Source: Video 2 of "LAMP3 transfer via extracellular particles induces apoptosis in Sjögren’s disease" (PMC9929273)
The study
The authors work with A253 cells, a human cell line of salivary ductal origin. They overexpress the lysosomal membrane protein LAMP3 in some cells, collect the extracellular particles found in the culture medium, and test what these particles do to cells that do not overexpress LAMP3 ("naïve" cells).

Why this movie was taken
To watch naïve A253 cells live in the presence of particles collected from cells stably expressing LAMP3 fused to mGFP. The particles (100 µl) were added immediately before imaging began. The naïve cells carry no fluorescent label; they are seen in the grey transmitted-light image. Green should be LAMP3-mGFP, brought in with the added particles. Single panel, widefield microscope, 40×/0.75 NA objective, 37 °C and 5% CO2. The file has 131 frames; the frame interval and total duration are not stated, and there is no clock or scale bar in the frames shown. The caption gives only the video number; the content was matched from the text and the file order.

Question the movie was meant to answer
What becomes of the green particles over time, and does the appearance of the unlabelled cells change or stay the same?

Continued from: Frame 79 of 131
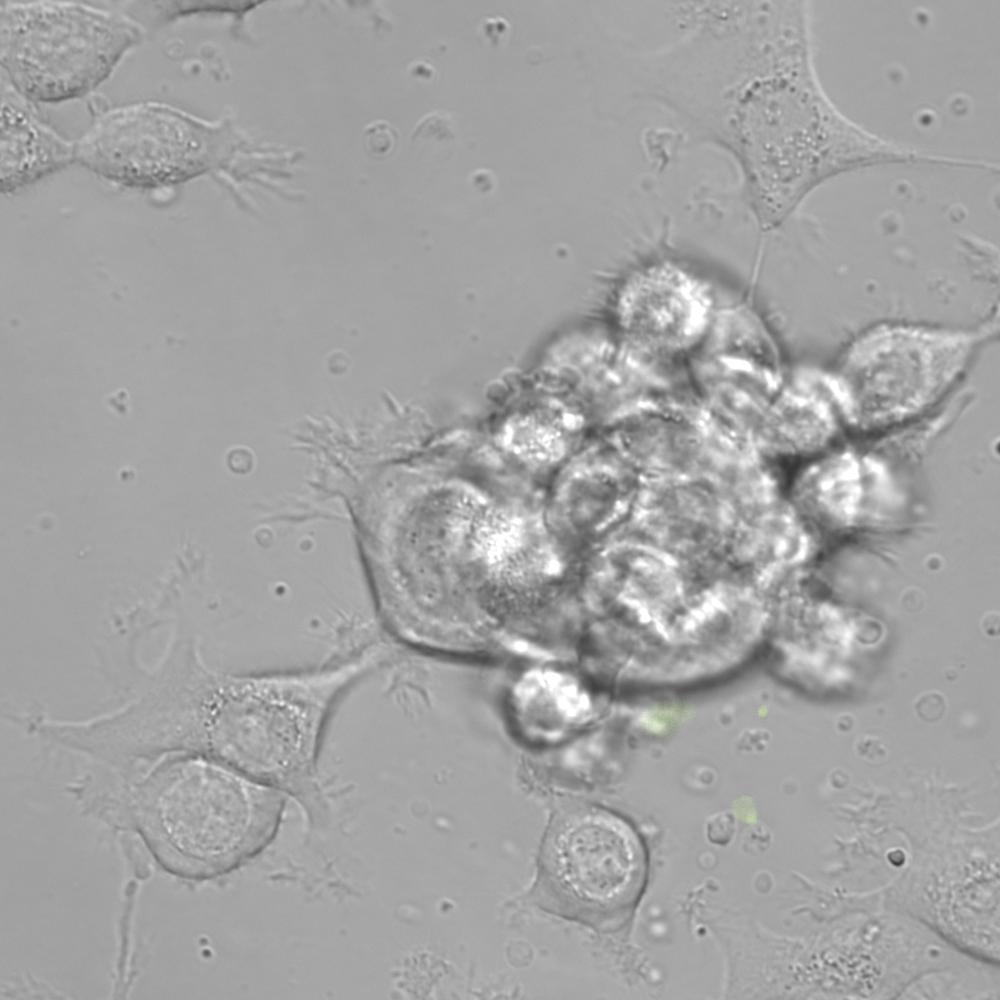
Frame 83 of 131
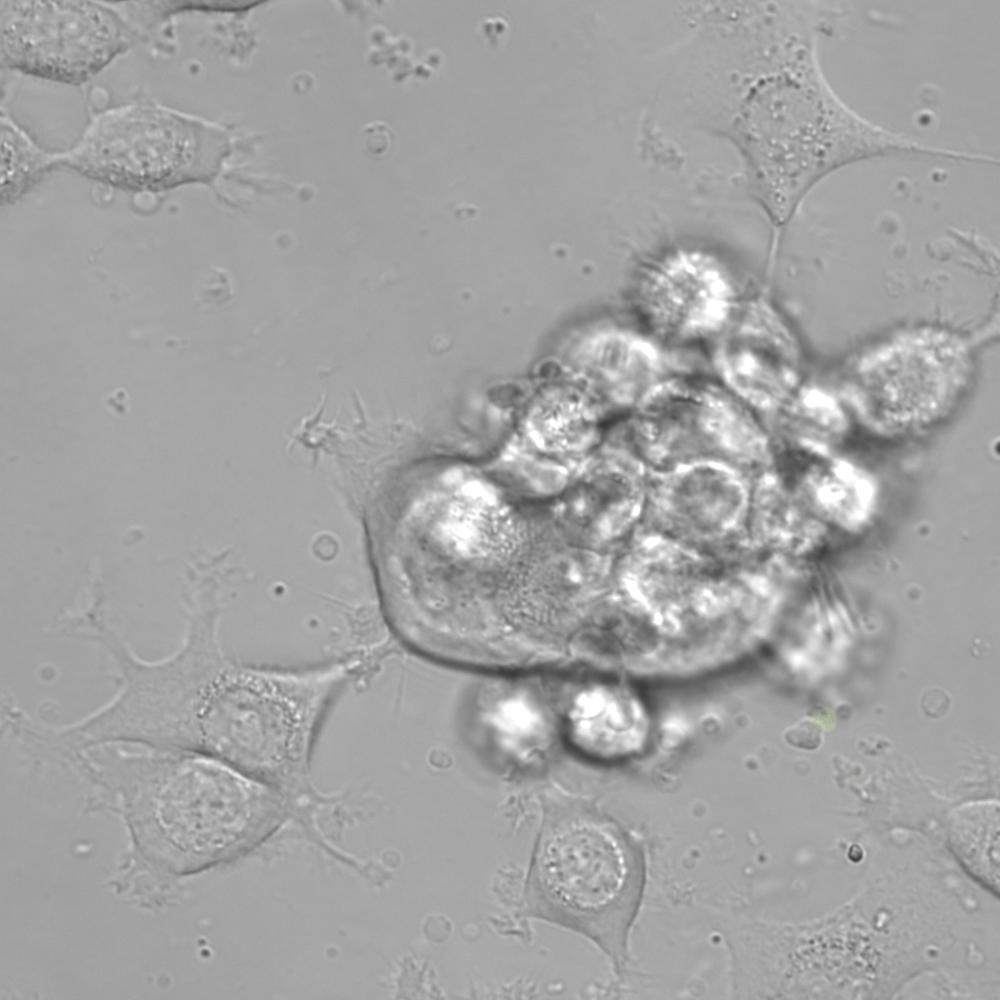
The mound is pulling the lobed cell into its wrapping layer. This cell spreads granular cytoplasm along the pile's underside until the notch between them disappears and one smooth margin runs beneath both, while its outer fringe shrinks to clumped remnants. Probably it trades substrate grip for cell-cell adhesion, with cortical tension smoothing the shared edge.

Release continues on the far side. The recoiled cell stays lumpy, now with straight strands running back to the mound, and its tapered neighbour draws up into a plump oval. The separate cell below elongates a tail, and the rounded member of the far pair flattens. A second refractile body appears beside the small round cell, perhaps detaching from under the mound; its origin is not visible.

LAMP3-mGFP beside the mound fades from view. The other labelled body drifts through the medium with a clear vesicle near it. The gap between the two varies, and the signal lies on the side toward which the vesicle moves next, so this is probably a single body that moved between the transmitted-light and fluorescence exposures. It stays outside any cell, and there are still no internal puncta.

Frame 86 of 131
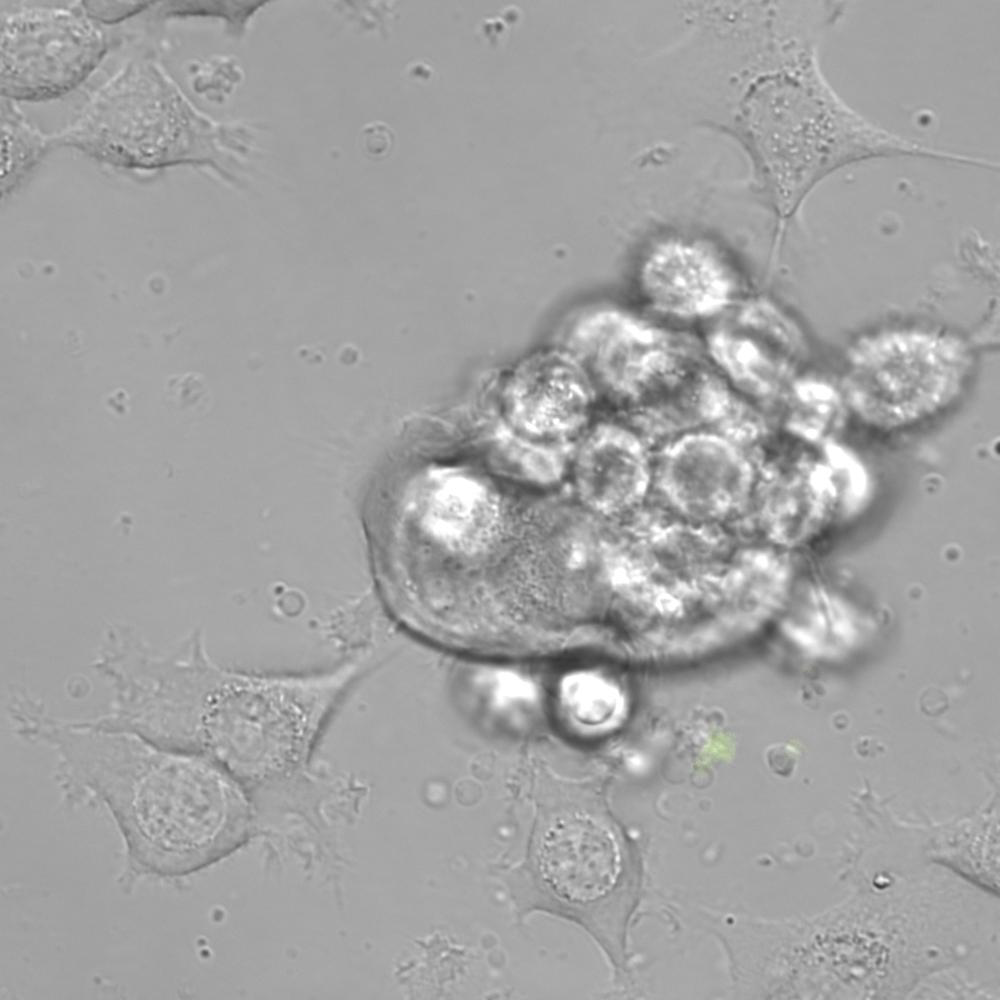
The wrapping layer is holding, with the lobed cell now part of the mound's smooth underside. This cell loses its last outlying fringe and keeps only a short, thin veil against its edge, probably because actomyosin contraction and cell-cell adhesion continue to outcompete its grip on the substrate. A slight dent reappears where it meets the pile, so the seam is not fully settled. The small cell beneath tightens into a smooth sphere, and the oval cell on the far side rounds a little more, still tethered.

Away from the mound, spreading and retraction continue. In the far pair, the granular cell trades its tall processes for a short, broad lamella, while its partner loses its long tail. A spindle-shaped cell in the distant cluster spreads into a triangle.

The drifting LAMP3-mGFP body changes sides relative to its vesicle image and once lies on top of it, as expected if one moving body is recorded at two moments. The second aggregate reappears among extracellular debris near the mound, so its earlier fading was not uptake. Still no internal puncta.

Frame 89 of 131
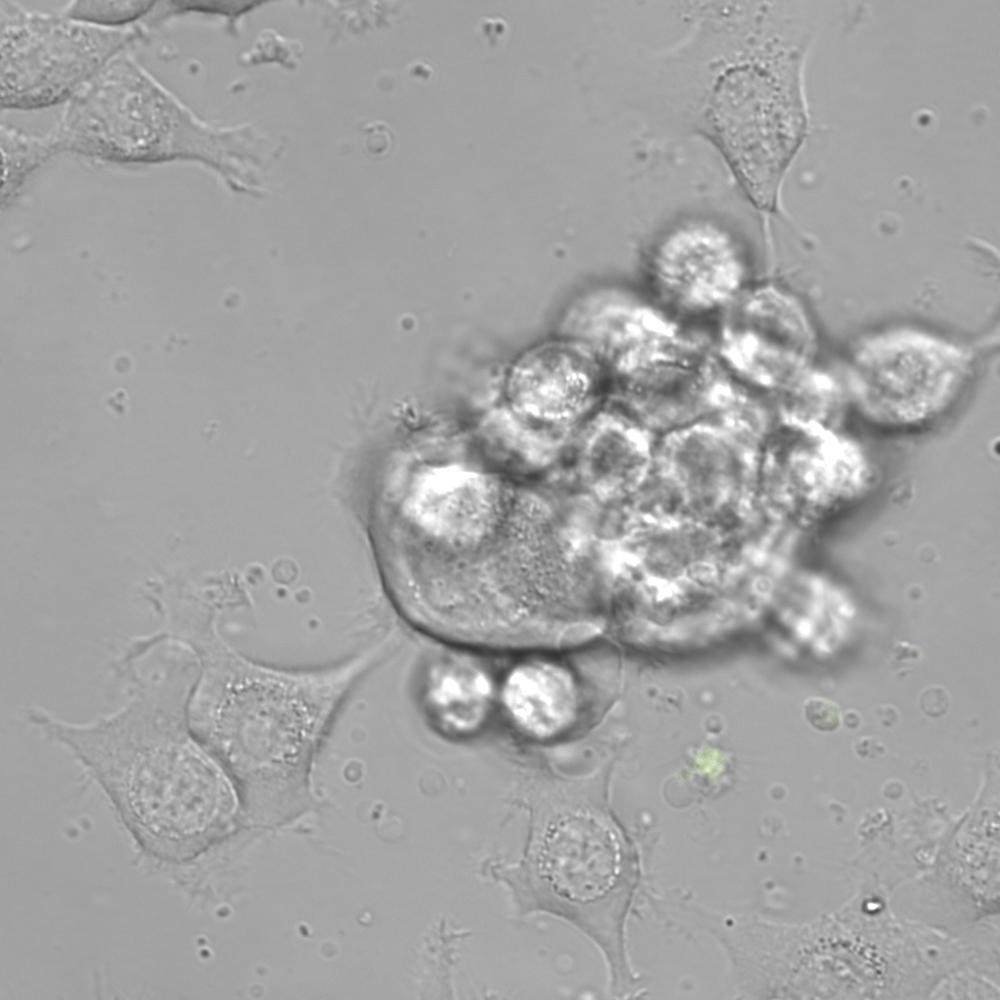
The small rounded cell beneath the mound is probably trying to regain a foothold. It first shifts away from the pile with its refractile neighbour, then moves back as a thin, organelle-poor membrane with a smooth outline balloons out beside it, reaching toward the seam. This could be an early spreading veil or a large bleb, where pressure pushes membrane off a weakened cortex. The neighbour, blurred before, is now a distinct sphere of similar size, probably a second rounded cell.

The seam between the lobed cell and the mound sharpens, so these cells stay individually bounded within the wrapping layer. The granular cell above abruptly drops its long side process and becomes teardrop-shaped on its tether, while the rounder member of the far pair extends a broad lobe along its partner.

One LAMP3-mGFP aggregate stays with the extracellular debris. The other remains a free body: its signal goes from beside its vesicle image to overlapping it, probably because it moved less between exposures. This supports the label lying on or in that vesicle itself, and no naïve cell shows internal puncta.

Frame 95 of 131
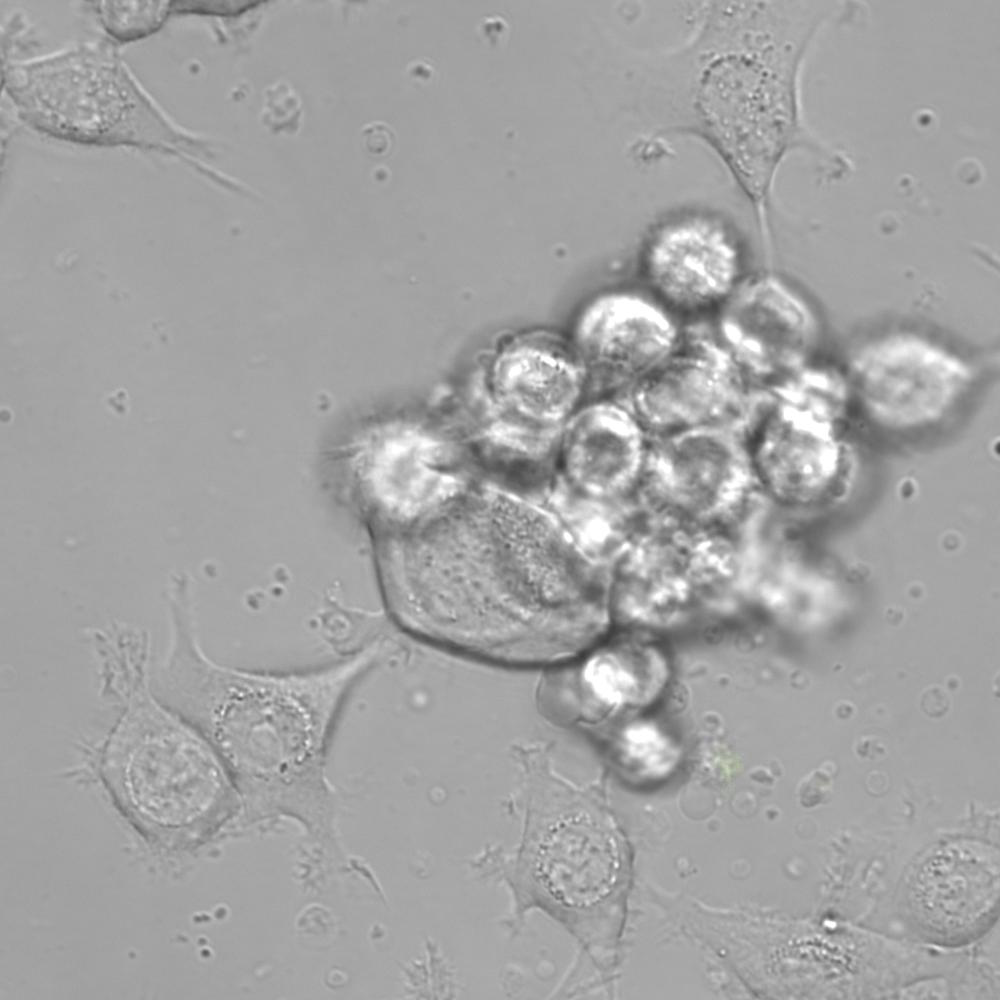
The wrapping layer is splitting at its seam. The lobed cell stays broad, taut and granular, now clearly bounded, while the cell beyond the seam gradually loses its smooth lower edge and bunches into a lumpy surface. Probably cell-cell adhesion no longer holds this layer continuous against each cell's own contractility. In the last step, the bright round cell lying over the lobed cell shifts abruptly to its outer margin.

The small rounded cell's thin membrane withdraws, leaving a compact sphere, then new veils appear on other sides. This repeated, shifting protrusion favours large blebs over my alternative of steady spreading. Its refractile neighbour swings around it to the side away from the mound, so the two are probably attached. In the far pair, the rounder cell withdraws its side process as its partner extends one upward.

The drifting LAMP3-mGFP body dims while its vesicle stays visible. The aggregate among the debris dims too, although the debris remains in place and sharp. Parallel fading of two bodies outside cells points to bleaching rather than uptake. No cell shows internal puncta.

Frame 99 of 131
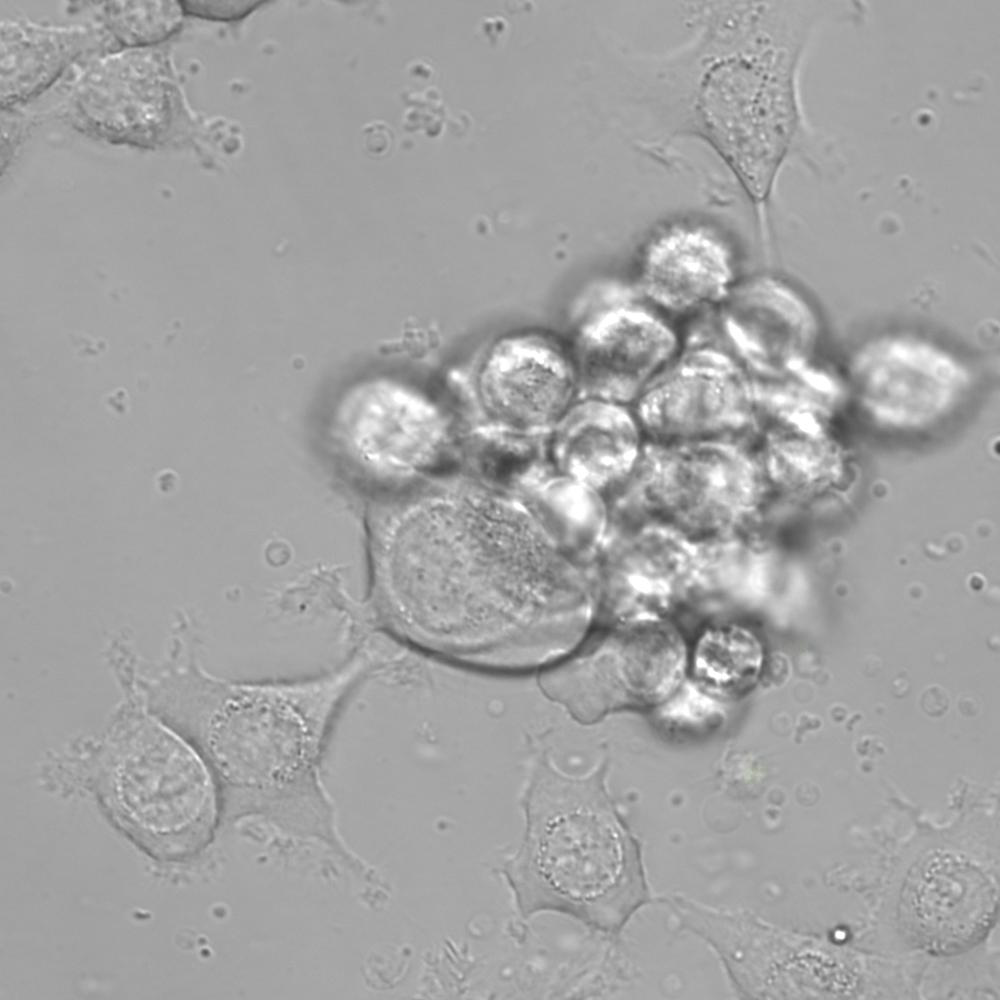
The small cell beneath the mound is spreading a thin sheet on the side nearest the lobed cell. The veil persists and broadens, and its smooth bulge becomes a wavy, pointed edge. This looks more like an actin-driven lamella than a bleb, so I weighted blebbing too heavily, though a mix of the two is possible. The bright patch over this cell slides off as a separate body, while the refractile neighbour swings up against the mound; the trio stays together, suggesting adhesion. As it comes into focus, the neighbour proves to be a sphere packed with coarse, refractile vesicles and no clear nucleus, probably a stressed or dying cell.

The wrapping layer stays split. A smooth, round body swells into view at the seam, perhaps a cell squeezed upward or a large bleb. The bright cell at the lobed cell's outer margin loses its fringe and rounds.

Among outlying cells, one at the cluster edge abruptly draws in its long tail, leaving beaded remnants, and the separate cell below shortens its tail into an angular shape.

LAMP3-mGFP stays faintly with the debris as the refractile neighbour moves away, arguing against attachment to that cell; the drifting body heads toward the mound's far flank. No internal puncta appear.

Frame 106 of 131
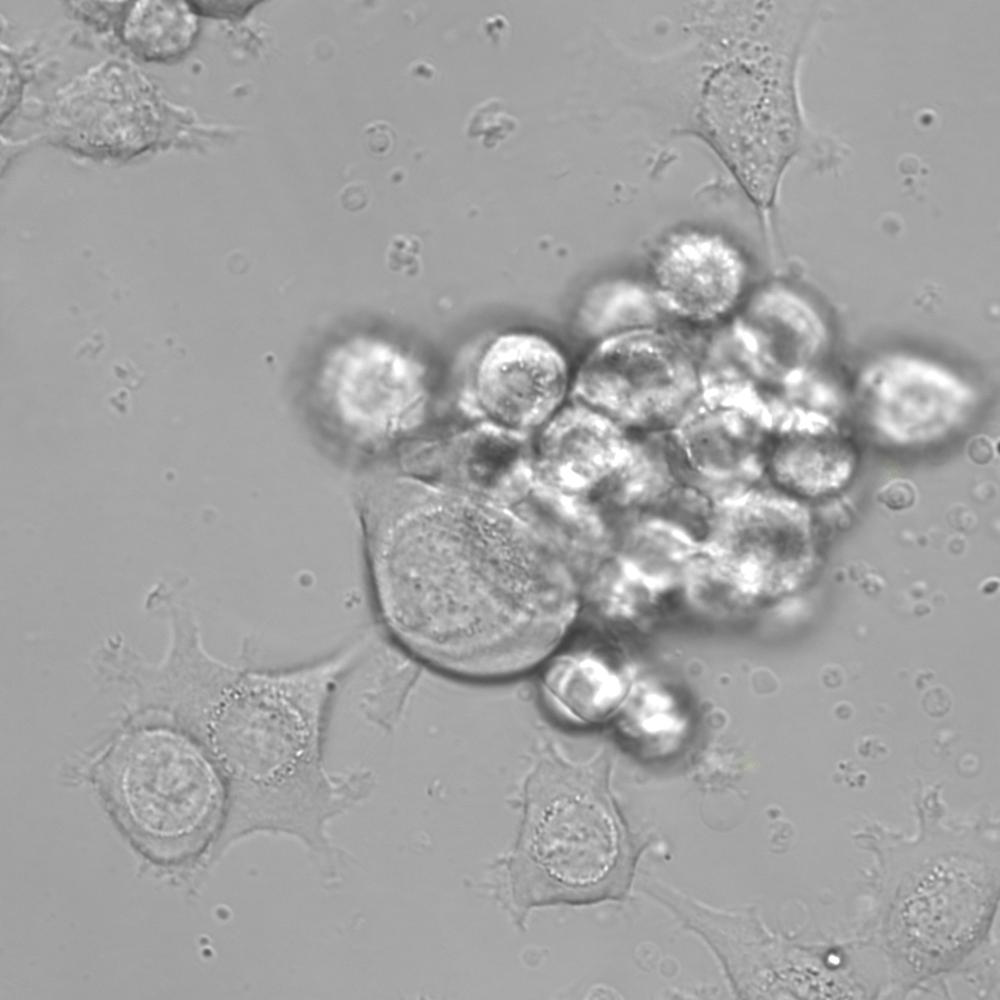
The small cell beneath the mound fails to establish a stable foothold. It keeps its thin, pointed lamella while its vesicle-packed neighbour swings around to its outer side, then in the last step the sheet vanishes and two compact, bright bodies remain, the inner one probably this cell. Such abrupt collapse after sustained spreading suggests that its adhesions failed under actomyosin tension. The bodies still touch.

The lobed cell stays broad and taut. The smooth body at its seam shrinks, reappears as an oval and disappears again, favouring a bleb over my squeezed-cell alternative, although movement in depth could contribute. The bright cell at its outer margin shifts away, joined to the mound by a thin veil. On the far flank a rough-surfaced round cell comes into view as the blurred, recoiled body there fades, possibly that cell drawn back up.

Elsewhere, the cell at the distant cluster's edge regrows a pointed process, and the granular cell of the far pair shortens its lower tail.

LAMP3-mGFP remains barely visible among the debris, while the drifting body passes along the mound's far flank and moves on without visibly sticking. No cell shows internal puncta.

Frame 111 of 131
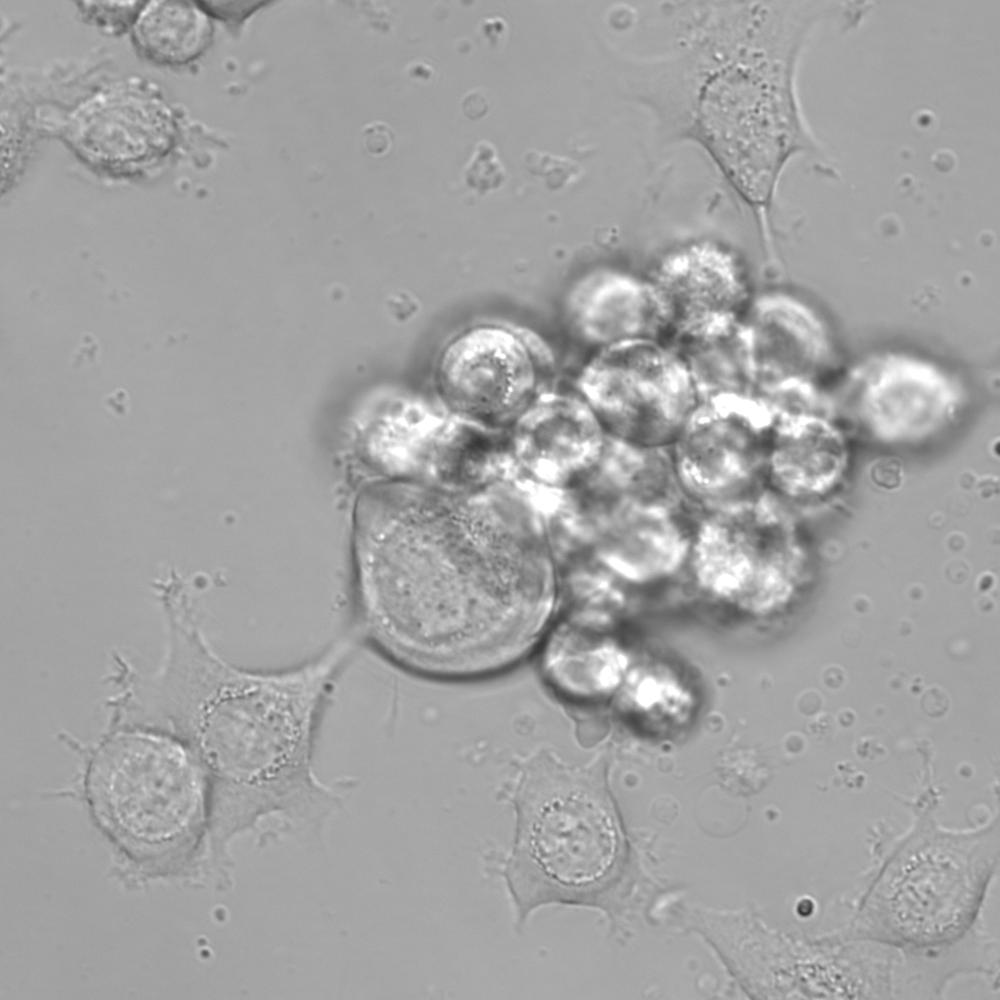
The mound is drawing a straying cell back in. The bright round cell at the lobed cell's outer margin stays out on its thin veil at first, then abruptly moves inward and presses against the lobed cell, where it bunches into a lumpy shape. Probably the veil acted as a contractile, adhesive tether. At the same time the lobed cell's tapered upper corner rounds off, and the fan of membrane at its outer edge shrinks to a thread, so cortical tension still seems to dominate there.

The small cell and its refractile partner swing out until the partner meets the separate cell below, then swing back, so that contact does not hold. The cell nearest the lobed cell then pushes out a thin, organelle-poor flap that persists while changing shape, another attempted foothold that could be a lamella or a bleb.

The last trace of LAMP3-mGFP disappears, although the debris that carried it stays in place and sharp. Dispersal and defocus therefore explain the loss poorly; after such gradual fading, bleaching is the likeliest cause. From here the label can no longer report uptake either way.

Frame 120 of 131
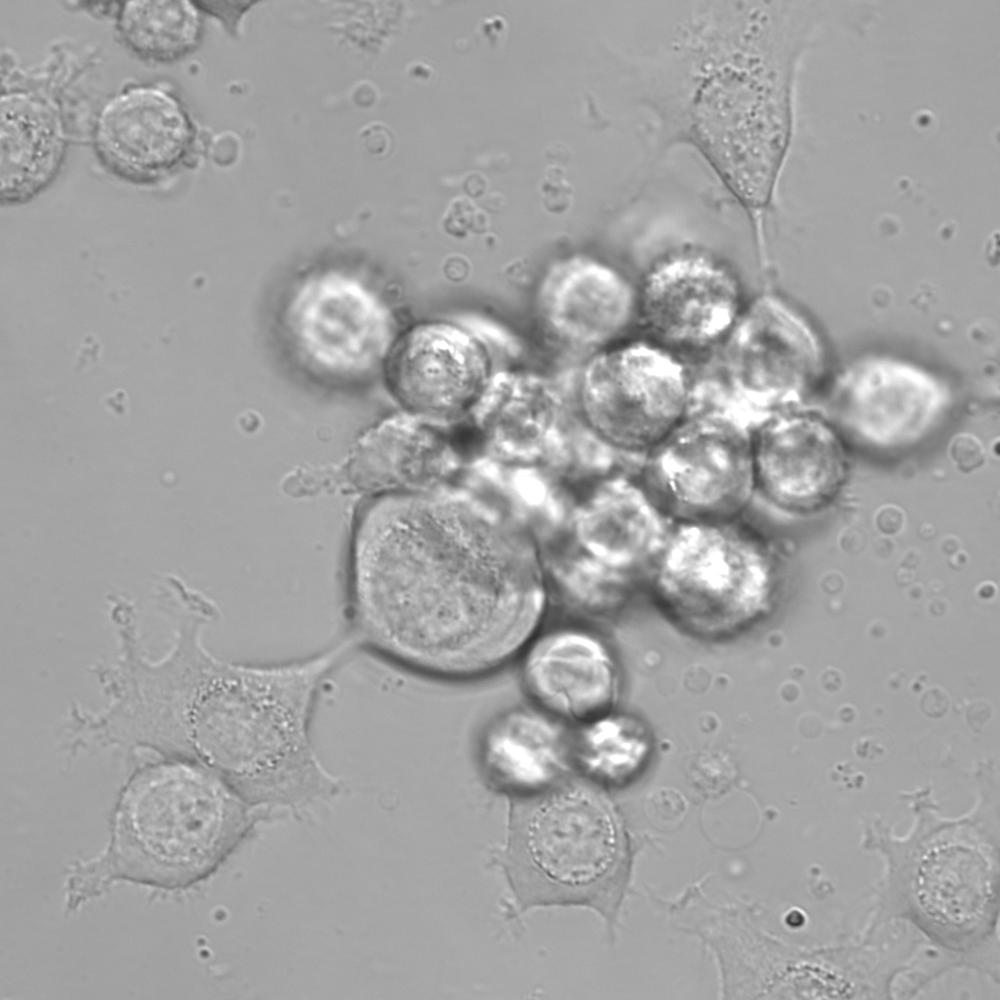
The mound is losing the cell I described as drawn back in. The lumpy body at the lobed cell's upper corner was probably two overlapping cells: a bright one sits there, slides away, and ends as a separate sphere beside a neighbouring round cell, leaving a flatter granular cell with a short trailing strand. My contractile-tether account therefore did not hold for long. The lobed cell stays taut, suggesting that these neighbours detach without disturbing its adhesions.

The small cell's thin membrane shifts around it, then is drawn in as it becomes a creased sphere against the lobed cell. Its partner resolves into two bodies resting over the separate cell's edge, one of them showing coarse vesicles. Because three bodies were already grouped here before, these are probably overlapping cells separating rather than a division, and no mitotic figure is visible.

The rounder member of the far pair slides under its partner, which spreads a lamella into the vacated space, while a fringed cell in the distant upper cluster rounds up smoothly. LAMP3-mGFP stays undetectable, so this remodelling continues without visible particle contact.

